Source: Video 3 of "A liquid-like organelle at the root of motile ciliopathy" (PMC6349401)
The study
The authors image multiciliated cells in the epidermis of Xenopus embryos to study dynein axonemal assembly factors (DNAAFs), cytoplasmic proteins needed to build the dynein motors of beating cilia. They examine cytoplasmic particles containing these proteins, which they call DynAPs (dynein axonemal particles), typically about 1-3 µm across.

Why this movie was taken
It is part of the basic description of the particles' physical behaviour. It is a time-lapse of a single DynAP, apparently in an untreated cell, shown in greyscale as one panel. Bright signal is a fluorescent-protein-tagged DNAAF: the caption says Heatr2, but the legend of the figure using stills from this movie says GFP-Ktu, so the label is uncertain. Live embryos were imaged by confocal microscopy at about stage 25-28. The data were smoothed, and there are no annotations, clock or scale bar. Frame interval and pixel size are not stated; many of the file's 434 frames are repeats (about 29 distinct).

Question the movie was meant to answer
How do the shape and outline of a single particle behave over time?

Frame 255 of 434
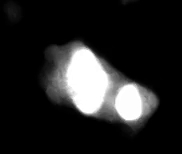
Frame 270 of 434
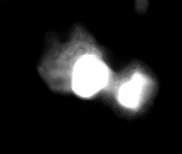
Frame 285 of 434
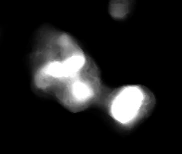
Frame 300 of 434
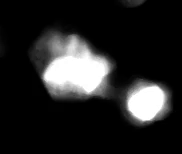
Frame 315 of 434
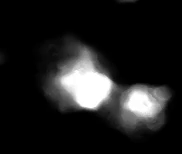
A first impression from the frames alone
Close contact fails to merge the cores at 255-270, but merging is rapid at 360-405. Seen: at 255 two smooth oval cores lie close together in a shared envelope, separated by a narrow zone of intermediate signal. At 270 they remain distinct, and at 285-300 they part. At 360 a bright neck forms, at 375 there is a saturated dumbbell, and by 405 one body. Established: similar liquid drops in true contact normally coalesce without pausing unless a barrier, high viscosity or opposing force intervenes. Inference: the outcome of contact may be gated. The DNAAF-rich cores may be separated by a shell or dilute layer that must drain, a thin organelle may lie between them, or outside tension may differ between encounters. Alternatively the 255 cores lie at different depths, or the late merger is overlap.

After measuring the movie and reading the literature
Droplet cores approach without touching, later merge
In one particle in one movie, two bright droplet halves came near each other and parted at least once before they merged, but a dim layer kept the bright cores visibly apart, so a true contact that failed to merge is not shown.

Condensates, droplets without a membrane, usually merge when they touch. The first reader saw two halves of a dynein axonemal particle lie close without merging at 255-270, then merge at 360-405, and asked whether contact is gated. That claim needs depth, unsaturated intensity, faster sampling, a second marker and repeats. None is available. The evidence is one particle in one movie; the other two movies are static.

The sequence is real. There are 29 distinct images, about 38.9 s apart from the times printed in Fig. 4A. After fission the halves approached four times. Three approaches did not merge and one did, but only 255-270 was close.

Core contact at 255-270 is not seen. The saturated cores are about 12 pixels apart in both samples, with grey 173 of 255 on the brightest path. The same gap appears at 75, during the earlier fission. Merger followed at 360, when the neck was almost saturated (249).

What fills the gap is less clear than I first reported. The summed halos of the two bodies predict 171 and 200, close to the measured value. But this test predicts poorly elsewhere: of 19 two-core images, 7 are clearly brighter and 7 clearly dimmer than predicted. The sharpest edges, which approximate optical blur, predict only 43 and 68. Dim fluorescent material therefore probably lies between the cores, as it does in most two-core images (17 of 19 show a link). Whether the dim envelopes are truly joined or merely overlap in depth cannot be told.

The late merger is probably real. The merged body is larger than the larger half in every separated image from 225 to 345 at four grey levels, and it rounds up over three intervals, about two minutes. The margin is thin at low thresholds.

The simplest account, about 60%, is that the dense cores first came near without touching and later touched. Depth difference, contacts missed between samples, and a real barrier remain open; the barrier has no direct test. Barriers or outside control are known for other condensates: P granules, simulated nucleoli, and granule fission at ER tubules.

The source paper reports fission and coalescence and shows the late merger, but not the 255-300 approach. Figs 5, 6 and 8 add mobility and static data only. What remains new is one undescribed approach and separation, of low interest until it is repeated in fast 3D.

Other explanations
1. Depth difference: cores and envelopes overlap only in projection at 255-270. For: DynAPs in static stacks occupy several depths. Against: nothing in the movie tests it. About 15%.
2. Missed events: the cores touched or joined and split between samples 38.9 s apart. For: Ktu FRAP recovers mostly within about 10 s (Fig. 4D); one and two lobes alternate between 30 and 75. About 10%.
3. Real gate: shell, draining layer, ER or outside tension. For: dim signal beyond blur lies between the cores; ER tubules mark P-body and stress-granule fission. Against: core contact not seen, one close approach, no second marker. About 8%.
4. Display clipping or smoothing produced the contrast. For: cores are saturated throughout and smoothing is unspecified. Against: clipping broadens bright bodies and would hide a gap rather than create one; it may exaggerate the neck at 360. About 7%.
Separate question: late merger as end-on dumbbell or overlap, about 15%. Against it: a dumbbell stage, rounding over three intervals, and area.

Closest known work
NEAREST: PMC6349401 (source, opened): same particle, fission and coalescence reported. Left as new: only the undescribed approach and separation at 255-300 with a dim link, in 1 particle.
PMC10088059 (opened, passages): ER tubules mark P-body and stress-granule fission; different organelle, and about fission.
PMC7785291 (opened, passages): inner- and outer-arm dynein sub-regions inside DNAAF-labelled DynAPs; no fusion time-lapse in the passages returned.
PMC8758715 (opened, passages; commentary): MEG-3 surface clusters resist P-granule coarsening.
PMC8613291 (opened, passages; simulation): two-droplet nucleoli held apart by an entropic barrier, with a thin-bridge dumbbell at the transition.
PMC8514506, PMC11788481 (abstracts only): viscoelastic and sticker-exchange limits on condensate fusion.

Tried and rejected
My first reading, that the gap light is fully explained by summed halos: a check showed the halo sum is a poor predictor (7 of 19 above, 7 of 19 below) and that edge blur alone falls short. My first report said 20 two-core images for the correlation; the printed rows number 21. Motion smear from near-parallel cores at 255: elongation varies in direction elsewhere, undecided. Total intensity as a z test: fluctuates from 582k to 1054k and clipped, uninformative. Absolute gap size: no scale, not converted. Literature searches found no DynAP report of contact without merger.

